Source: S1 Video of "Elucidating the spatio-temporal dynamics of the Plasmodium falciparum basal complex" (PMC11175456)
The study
The malaria parasite P. falciparum multiplies inside human red blood cells by schizogony, in which one mother cell (schizont) is divided into 16–36 daughter cells (merozoites). Each forming merozoite has a ring at its dividing edge, the basal complex. The authors tag basal complex proteins and use expansion and live-cell microscopy to study where they are, when, and how the ring works.

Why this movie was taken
It follows two basal complex proteins together in live, late-stage schizonts with no drug treatment. PfCINCH-mScarlet (magenta) marks the basal complex; PfMyoJ-mNeonGreen (green) reports the myosin PfMyoJ. Left panel: merge; middle: PfCINCH only; right: PfMyoJ only. Each frame is a 3D rendering of an Airyscan confocal z-stack. The caption gives one stack every 3.5 min for 3 h (the methods say every 3 min for 2.5 h), shown at 0.5 s per time point. Scale bar 1 µm.

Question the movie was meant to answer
How are PfMyoJ and PfCINCH distributed within the parasite, and does the distribution or brightness of either change over time?

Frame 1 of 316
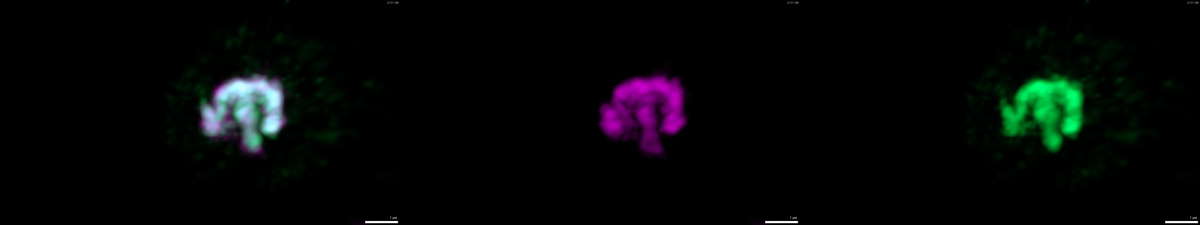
The basal complex is the ring-like machine at the trailing edge of each forming merozoite. It travels with the growing inner membrane complex away from the daughter's apical end. In other work on P. falciparum, the ring first widens as it moves down the daughter, to almost 1 µm across, then narrows to little over 0.1 µm, closing the base so that the merozoite can separate from its siblings and the residual body. PfCINCH is a ring component that arrives early, whereas PfMyoJ joins midway through segmentation, when the rings are widest (PMC10317984). PfMyoJ is a plausible contractile motor by analogy with Toxoplasma MyoJ, but this recording without treatment cannot test that. It can show whether the two proteins stay together and keep their levels as division finishes.

This schizont has already loaded PfMyoJ onto its basal complexes and is probably late in segmentation. Both proteins occupy the same compact cluster, a curved band with a central stalk less than 3 µm across, and most of it is double-labelled. A full brood of rings at their widest would need more room, so many neighbouring rings, probably already narrowed, seem to be packed together here, although no single ring can be traced. The PfMyoJ-rich stalk and the PfCINCH-rich margins hint at unequal proportions, but channel scaling or blur could also produce them. The faint PfMyoJ specks around the cluster may be only background. One time point cannot show whether contraction is still under way.

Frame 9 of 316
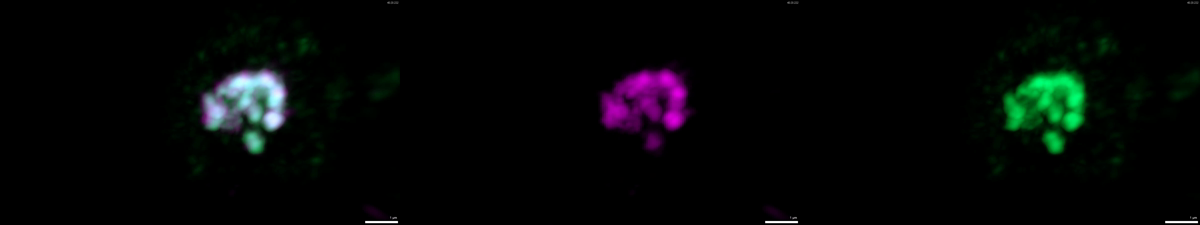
The basal complexes shift slightly against one another over what is probably a single time step, a few minutes, and PfMyoJ and PfCINCH move together. The central stalk has separated into an upper part and an isolated spot, and the complex at the end of the curved band has become a compact, strongly double-labelled spot. The stalk was therefore probably neighbouring complexes overlapping, rather than one continuous structure as my first description could suggest.

Individual rings may be narrowing toward the base of their merozoites, which would leave small, separate foci. A small rotation or settling of the schizont between stacks could also pull overlapping rings apart, and no open ring can be followed as it closes. The isolated spot carries both proteins but is relatively rich in PfMyoJ, as the stalk end was before, so unequal proportions at that site persist. Neither protein shows a clear overall loss, and the cluster keeps its general layout.

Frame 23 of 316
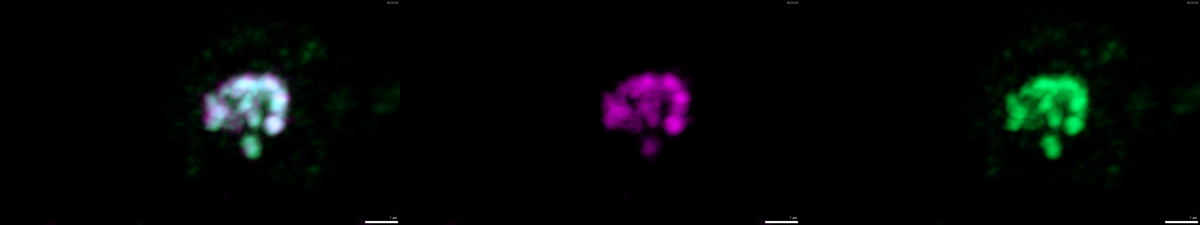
The basal complexes show no biological step here, and these frames are probably one stack seen from a viewpoint that begins to turn partway through. Every focus keeps its PfMyoJ and PfCINCH pattern, and the whole cluster slides smoothly by only about 0.1 µm, so its drift is no evidence that the schizont moved. The isolated complex parts from its neighbours by less than 0.05 µm in the same slow tilt.

The interval therefore cannot tell whether rings are narrowing. The compact foci do not shrink, but no time has passed in which they could. The isolated complex is about half a micron across including blur, smaller than the nearly 1 µm of a fully widened ring in other work (PMC10317984), so if it is one ring it has probably narrowed already. It stays relatively rich in PfMyoJ from these slightly different angles.

The dim hollow inside the curved band also stays open. It could be the opening of one ring or simply a space enclosed by several complexes, so it cannot be used to measure constriction.

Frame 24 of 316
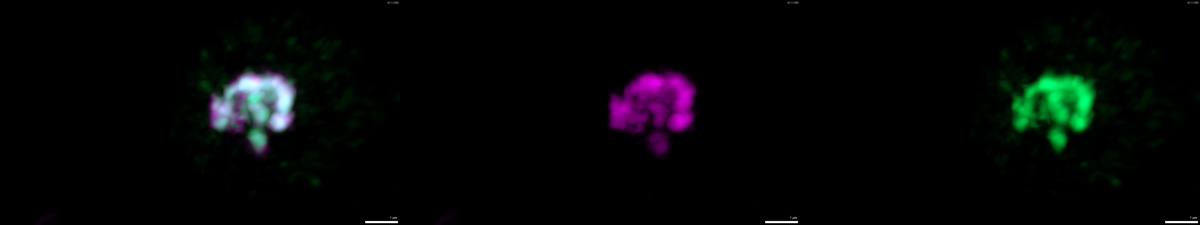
The basal complexes jostle again within one imaging step, and PfMyoJ and PfCINCH still travel together. The central foci now run together as a near-continuous stalk, and the isolated complex lies slightly closer to them, although it remains a distinct focus, so a separate ring is still a reasonable reading. Ring closure should not undo itself, so this back-and-forth favours reorientation of the schizont, or merozoites shifting against one another, over constriction. Some of the change is probably only a different viewing angle.

That complex stays relatively rich in PfMyoJ, but PfCINCH now extends past PfMyoJ at its outer tip, and also flanks the compact complex at the end of the band. This could mean the two proteins occupy slightly different parts of the ring, though movement between channels or broader PfCINCH blur would give similar fringes. The PfMyoJ specks around the cluster do not keep their pattern, which supports background over a stable second pool. Neither protein is clearly lost from the complexes.

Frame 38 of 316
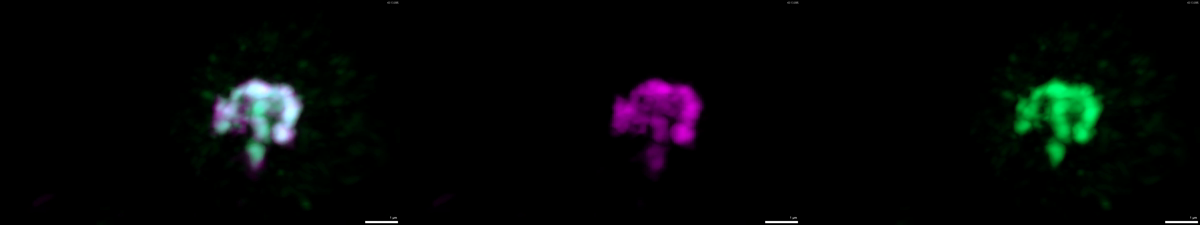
The basal complexes show no new step in division here, and these frames probably add almost no biological time. The cluster slides and tilts smoothly, keeping its internal pattern of PfMyoJ and PfCINCH, and even the faint PfMyoJ specks around it keep their arrangement. The abrupt changes at frames 9 and 24 lie 15 frames apart, which would fit 0.5 s per stack at 30 frames per second. So this again looks like a single stack rendered from a slowly turning viewpoint.

The isolated complex appears to part from the stalk and its dim PfCINCH tip lengthens, but PfMyoJ does not withdraw from it. The tilt may expose depth blur or a slight channel offset, which weakens the fringe as evidence for separate positions within the ring. Summed brightness also changes by several percent with viewing angle alone, so small differences between stacks should not be read as recruitment or loss. Nothing indicates constriction.

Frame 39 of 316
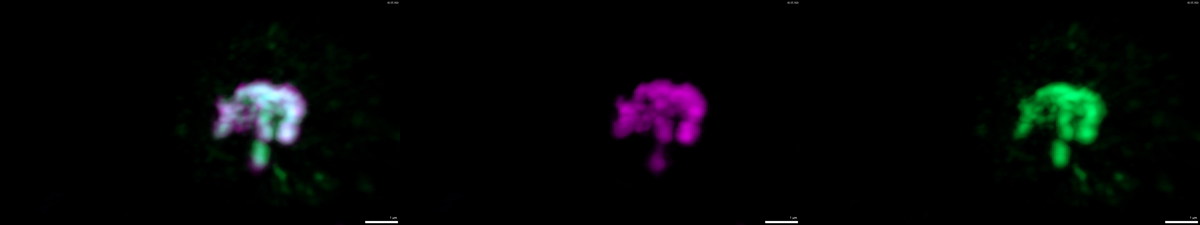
The basal complexes shift again as one group, and PfMyoJ stays with PfCINCH at every resolvable site. This abrupt change comes 15 frames after the last, as expected if each stack is held for that long, so it probably represents one new step of about 3 to 3.5 min.

The isolated complex goes from tapered to a short, blunt rod, and its dim PfCINCH tip shortens. A tilted ring seen nearly edge-on could look like this, but no opening is resolved, so it cannot be called closure. The changing tip further weakens the case that PfCINCH occupies a fixed outer zone. The complex at the opposite end of the band from the compact focus elongates, while the stalk and that focus persist, so neighbouring merozoites may be shifting slightly within the schizont.

The PfMyoJ specks rearrange, including a new streak near the isolated complex, which again favours noise or a mobile pool. Neither protein is clearly lost.

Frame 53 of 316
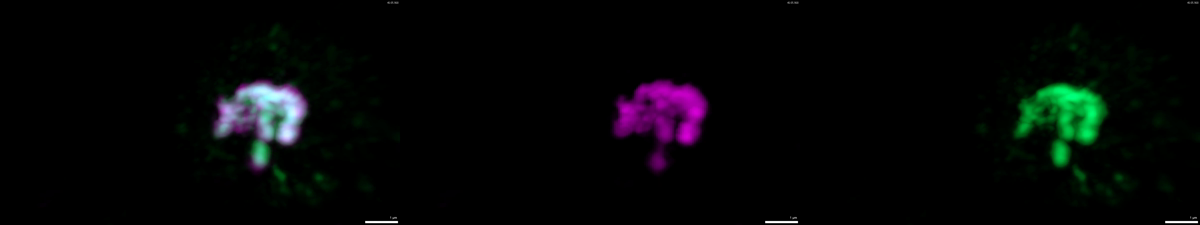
The basal complexes do not visibly progress here. PfMyoJ and PfCINCH keep the same pattern and balance throughout, and even the faint PfMyoJ specks hold their arrangement, so this is probably still the single stack that began at frame 39.

The isolated complex lengthens and its dim PfCINCH tip extends, then both return almost to where they started. A closing ring would not reverse smoothly in step with the whole cluster, so the rendered view is probably rocking back and forth rather than turning one way as I suggested at frame 38. My frame 39 use of the shortening tip against a fixed outer PfCINCH zone was therefore unsound, because viewing angle alone changes its length.

The isolated complex stays rich in PfMyoJ and poor in PfCINCH from every angle, so its unequal balance is not just overlap with neighbours. Whether that reflects a different ring stage or the imaging depth remains open.

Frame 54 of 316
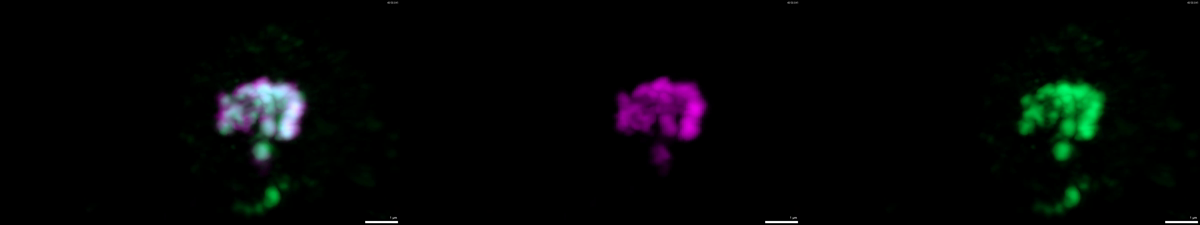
The basal complexes shift slightly again at the expected start of a new stack, about 3 min later, with PfMyoJ and PfCINCH still together across the main cluster. The band now resolves into more small double-labelled foci, and the isolated complex goes from a rod to a rounder spot. Both could reflect narrowing rings, but a tilt of the schizont or a sharper stack would look the same, and no opening can be followed as it closes.

The striking change is a bright PfMyoJ-channel spot with a curved tail, beyond the isolated complex and without detectable PfCINCH. It is far brighter than the earlier specks, so calling those signals mere background does not cover it. Shedding from a complex is not shown: no single ring visibly dims to match. It is not excluded either, because PfMyoJ summed over the cluster falls by nearly a tenth at this step, although PfCINCH falls almost as much, which points to a changed view. The spot may be a mobile PfMyoJ pool, or an autofluorescent particle that moved during the scan; whether it persists in later stacks will help decide.

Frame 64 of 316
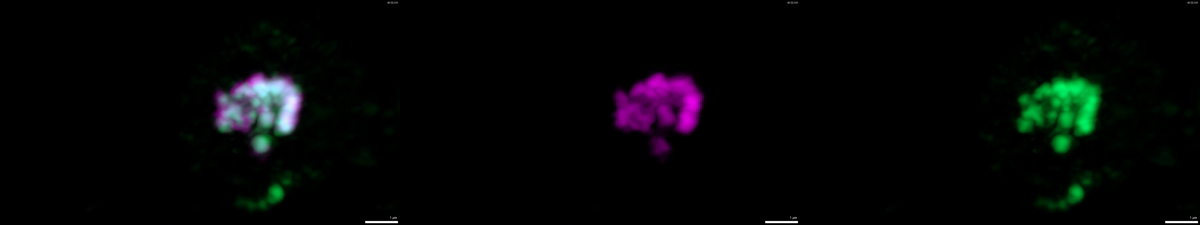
The basal complexes do not visibly advance over this interval. PfMyoJ and PfCINCH keep the same foci and balance while the whole cluster tilts smoothly, so this is probably still the stack that began at frame 54, and the PfMyoJ-only spot's presence throughout does not yet show that it persists in time.

The changing view does help to place that spot. It slides slightly one way as the basal complexes slide the other, so it probably lies at a different depth from them, and PfCINCH stays undetectable there from each angle. That makes it less likely to be material still attached to a ring, but a separate PfMyoJ pool and an autofluorescent particle, perhaps moving during the scan, both remain possible.

The isolated complex stays compact and rich in PfMyoJ as its dim PfCINCH tip shortens with the tilt. The tip's length again follows viewing angle, so it reports neither PfCINCH loss nor ring closure.

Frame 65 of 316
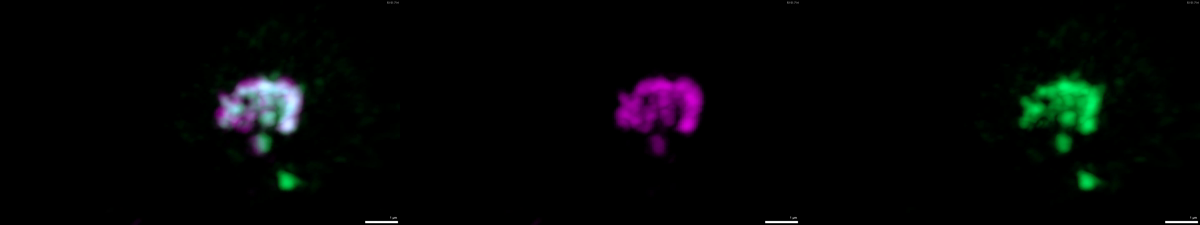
The PfMyoJ-only spot persists into a new stack, making a one-off noise event unlikely. It shifts by roughly half a micron, and the isolated complex barely moves, so it seems to move independently of the rings. Its curved tail has gone and the spot is now a compact wedge, so the tail was probably motion during the scan or loosely associated material. PfCINCH remains undetectable there. A mobile PfMyoJ pool or an autofluorescent particle remain the main options.

The basal complexes keep their overall arrangement, but PfMyoJ is beginning to fall relative to PfCINCH. Summed over the cluster, PfMyoJ is now roughly a fifth below its starting level, beyond what viewing angle alone has produced, whereas PfCINCH is about 5% lower. The isolated complex shows the same trend, dimming in PfMyoJ while its PfCINCH holds. Early PfMyoJ release and faster bleaching of its tag would both look like this.

PfCINCH now shows clearer gaps within the band, but these cannot be assigned to individual rings. In the isolated complex PfCINCH and PfMyoJ sit slightly side by side, which could reflect movement between channels as easily as different ring positions. Constriction is not evident.

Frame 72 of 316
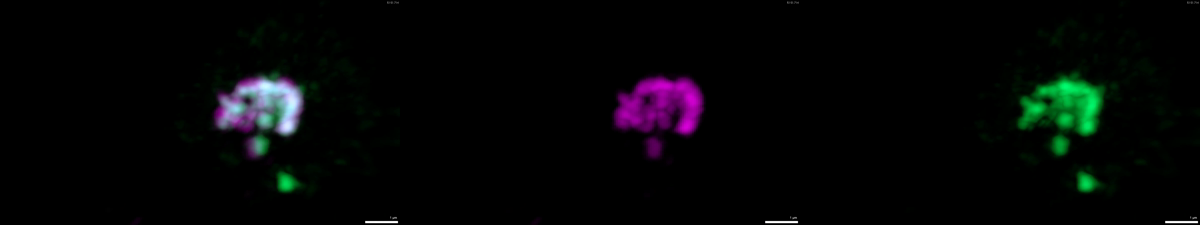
The basal complexes do not visibly advance here. PfMyoJ and PfCINCH keep the same foci, gaps and balance throughout the cluster, and no abrupt rearrangement occurs, so this is probably still the stack that began at frame 65, seen from a slowly changing angle. It adds no evidence for constriction, or for loss of either protein.

In the isolated complex, the dim PfCINCH side edges gradually farther out from PfMyoJ. A steady change with viewing angle suggests that the two signals are centred at slightly different depths, so part of the side-by-side arrangement I noted at frame 65 depends on the view. A uniform channel offset alone fits poorly, because the bright limb of the band has no matching one-sided displacement. Movement of this complex between channels, or a real difference in position within a tilted ring, could still explain it.

The PfMyoJ-only spot keeps its wedge shape without detectable PfCINCH, but its persistence within one stack cannot separate a PfMyoJ pool from an autofluorescent particle.

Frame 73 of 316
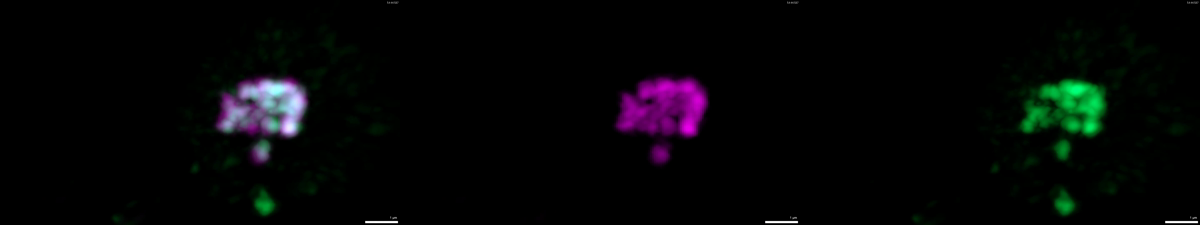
The PfMyoJ-only spot moves again, nearly a micron over one new stack, while the isolated complex next to it shifts only slightly. It ends up farther from the rings, about 3 µm from the middle of the cluster, and is somewhat dimmer, still without detectable PfCINCH. A particle drifting near the schizont's edge, or even in the red cell or outside it, now seems likelier than PfMyoJ tethered to a basal complex, though a mobile PfMyoJ pool remains possible.

The basal complexes stay double-labelled, but the smooth limb of the band breaks into separate foci. Neighbouring rings tilting or resolving better would explain this as well as narrowing would.

In the isolated complex PfMyoJ looks smaller and dimmer for a second step running and now sits toward the cluster, with PfCINCH extending outward and becoming about a third brighter. Because PfCINCH brightens there, simple loss of focus does not explain the fading, so PfMyoJ loss from this ring is plausible. Its PfMyoJ-rich balance is thus less stable than I concluded at frame 53, and the changed offset argues against a fixed side-by-side arrangement. Tilt, movement between channels and bleaching of the PfMyoJ tag are still possible contributors.

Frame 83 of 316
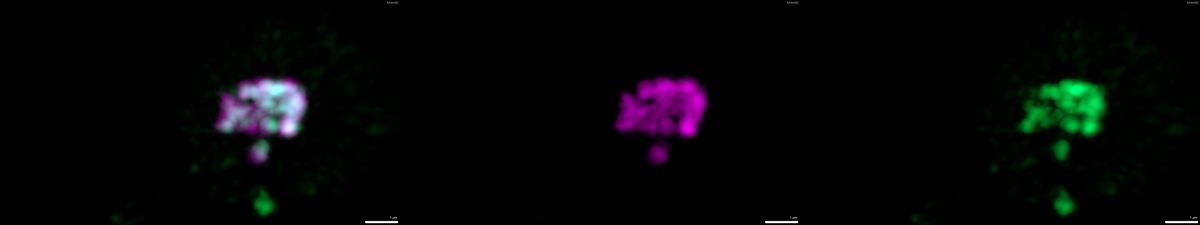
The basal complexes do not visibly progress here. PfMyoJ and PfCINCH keep the same foci, gaps and relative brightness, and the surrounding PfMyoJ specks keep their pattern, so this is probably still the stack that began at frame 73, seen with a very slight tilt. It adds no new evidence on constriction, or on whether the isolated complex is losing PfMyoJ.

The isolated complex keeps PfMyoJ toward the cluster and PfCINCH outward, so that split belongs to this stack rather than to one viewing angle. The compact focus at the end of the limb has a small PfMyoJ fringe on its outer side, while the opposite margin of the cluster is fringed by PfCINCH. A sideways shift between channels would produce that pairing, so frame 72's argument against a channel offset does not carry over to this stack. PfCINCH also rims the top of the cluster, however, so broader blur or real differences between rings may contribute.

The PfMyoJ-only spot is unchanged, leaving its identity open.

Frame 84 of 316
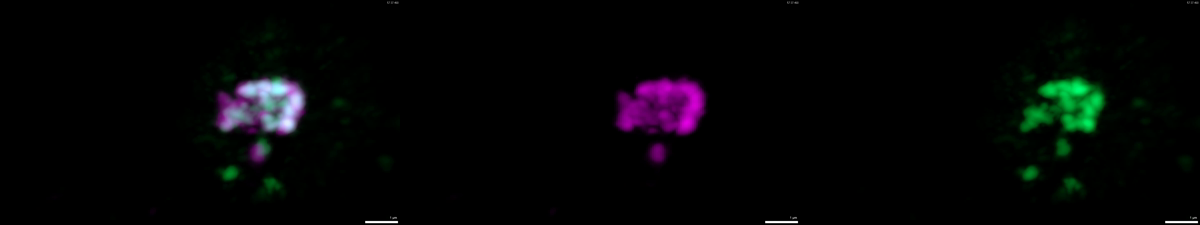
The basal complexes still carry both proteins into a new stack, but PfMyoJ is slipping away from PfCINCH. Over the whole cluster PfMyoJ is about 30% below its level at the start, while PfCINCH is almost unchanged. The decline is steepest on the limb farthest from the compact focus, where PfMyoJ has roughly halved, so some rings may be releasing it sooner than others, although tag bleaching could add a general decline. The limb that had broken into foci is smoother again, so that break-up was more likely tilt or resolution than progressive ring narrowing.

The isolated complex follows the same trend. Its PfMyoJ is smaller and dimmer for a third step, while PfCINCH changes little and still lies on the side away from the cluster. Selective PfMyoJ loss is now more plausible, though one small ring could also be tilting. The PfMyoJ fringe beside the compact focus has disappeared while the isolated complex remains split, which argues against one uniform channel shift.

Two PfMyoJ-only bodies now replace the single spot: a compact one about 1.4 µm away and a dimmer, forked one closer to the old site. One may have split, a second may have entered the volume, or one moving body may have been captured twice during the z-scan. The rings' dimming does not establish them as its source.

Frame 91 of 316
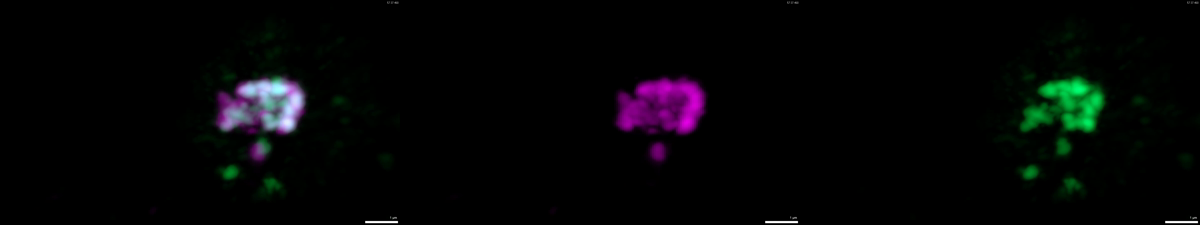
The basal complexes show no visible progress here. PfMyoJ and PfCINCH keep their foci, gaps and brightness, and both PfMyoJ-only bodies hold their shape and place, so this is probably still the stack that began at frame 84. It adds no evidence for ring closure or further PfMyoJ loss from the isolated complex, and cannot show whether the two bodies came from one.

The isolated complex still has PfMyoJ on the side facing the cluster and PfCINCH on the far side, about a quarter of a micron apart. The main cluster carries a weaker version of the same polarity: a PfMyoJ cap on its far edge, and a PfCINCH fringe below the compact focus nearest the isolated complex. My frame 84 argument against a channel shift was therefore too strong, because a shift along this axis could contribute to the split. PfCINCH also fringes the sides of the cluster, so blur or real differences between rings may add to it.

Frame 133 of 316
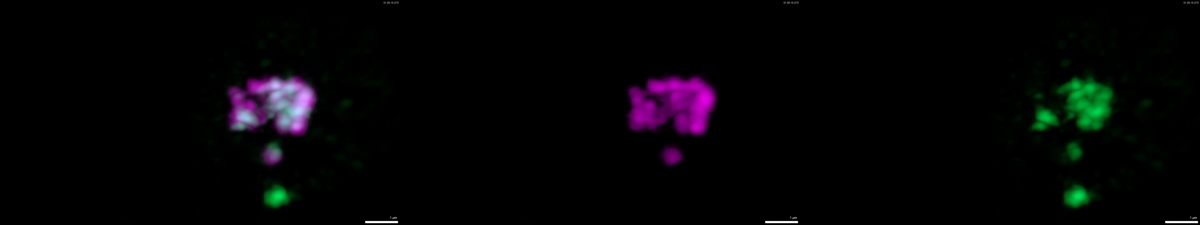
The basal complexes stay clustered over three stack steps, roughly 9 minutes, while the PfMyoJ/PfCINCH imbalance becomes obvious. PfMyoJ on the rings falls by more than a quarter in this interval, to about half its level at the start, whereas PfCINCH stays nearly constant. The loss is patchy: PfMyoJ thins along the limb on the far side from the compact focus and along the adjoining upper margin, breaking its link to the main group by the end, while PfCINCH still spans these sites. It is gentler around the compact focus. Bleaching could contribute to the general decline but would not by itself produce the pattern. Some rings may be releasing PfMyoJ earlier than others, although tilt and depth also affect single sites. No ring closure is resolved.

The isolated complex does not lose PfMyoJ smoothly: it recovers, dims and partly returns, while PfCINCH stays fairly steady. Its two signals also overlap more.

The two PfMyoJ-only bodies fade and almost vanish before one bright body appears about 1.3 µm beyond that complex, without PfCINCH. Such rapid disappearance and return fits a particle or pool moving through the imaged volume better than material gradually shed from rings.

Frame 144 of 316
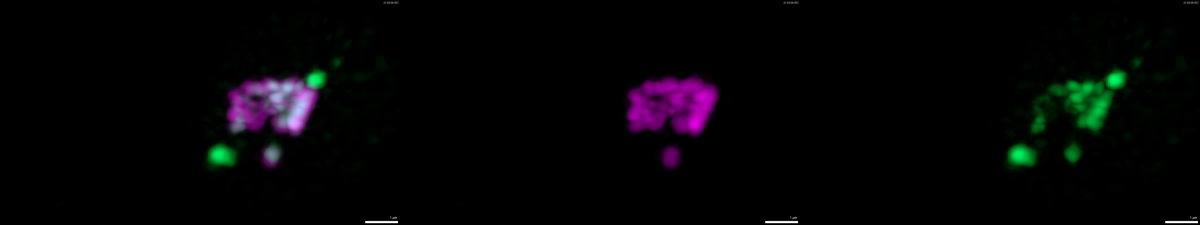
The basal complexes continue to lose PfMyoJ unevenly, while PfCINCH holds steady over what is probably one new stack. On the limb where PfMyoJ was already thinning, its bright double focus becomes a dim, narrow chain, yet PfCINCH still covers the whole limb. The isolated complex keeps roughly its PfMyoJ brightness, so neither bleaching nor display scaling easily explains the dimming. Selective PfMyoJ release gains support, although tilt remains possible because faint PfMyoJ reappears along the link and upper margin. PfCINCH now shows small dark gaps that could be ring openings, but no closure can be followed.

Two bright PfMyoJ-only bodies now lie on opposite sides of the cluster, nearly 4 µm apart. One sits about 1 µm from the dimming limb, but a comparably bright body existed before this loss, so it need not be shed material. If it is the same body, it moved about 2 µm in minutes, independently of the rings. The other touches the cluster's far corner, beside rings that show no matching PfMyoJ loss.

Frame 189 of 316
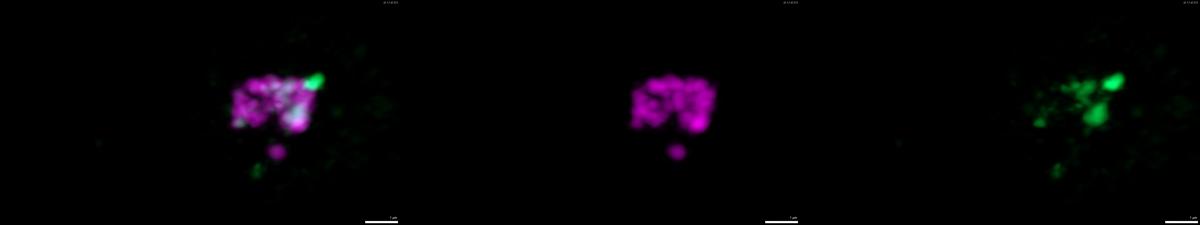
The basal complexes keep losing PfMyoJ unevenly while retaining PfCINCH, over what are probably three new stacks, or about 10 minutes. The isolated complex fades stepwise in PfMyoJ until none is detectable, yet its PfCINCH remains a compact focus. The far limb briefly regains its PfMyoJ double focus, then dims to one small spot while PfCINCH still spans it. That rebound shows that tilt or depth affects single steps, and the isolated complex no longer serves as the stable reference I used at frame 144. The compact focus, however, stays rich in PfMyoJ, so uniform bleaching still fits poorly. PfMyoJ is probably leaving some rings before others as segmentation ends, while PfCINCH stays as a longer-lived scaffold. No ring is seen closing.

A bright PfMyoJ-only body appears beyond the isolated complex, rounds up, then leaves only a faint remnant, too abrupt for gradual accumulation of shed protein. The body at the cluster's corner persists, possibly attached there, but its identity remains unknown.

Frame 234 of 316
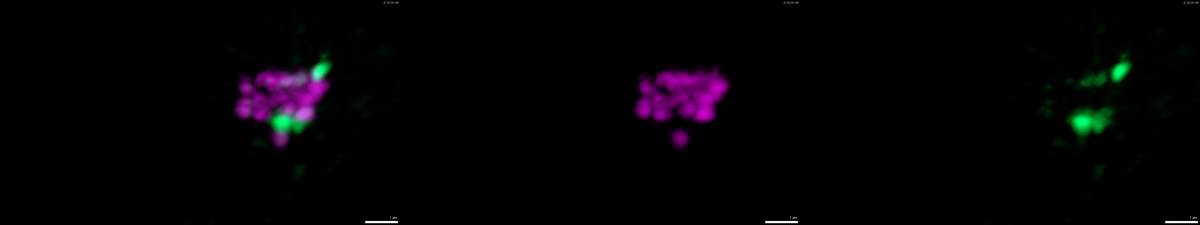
The basal complexes continue to lose PfMyoJ while keeping PfCINCH, over what are probably three new stacks, or about 10 minutes. The loss now reaches the compact focus, which I used at frame 189 as evidence against bleaching. Its PfMyoJ drops early, then stays as a smaller patch that partly extends beyond PfCINCH. Only traces remain on the far limb, and a thin chain persists along the upper margin. The corner PfMyoJ body stays bright and moves with the cluster, but it may not be ring protein, so it is a weak control for bleaching.

PfCINCH ends as more distinct, rounded foci, especially on the far limb. Closed or nearly closed basal rings could look like this, but so could reorientation, and no opening is followed as it shrinks.

A PfMyoJ-only body holds its place for two stacks, then is gone as a similar one appears about 2 µm away, between the compact focus and the isolated complex. One body probably moved there; sudden reloading of a ring is less likely, because little PfCINCH underlies it.

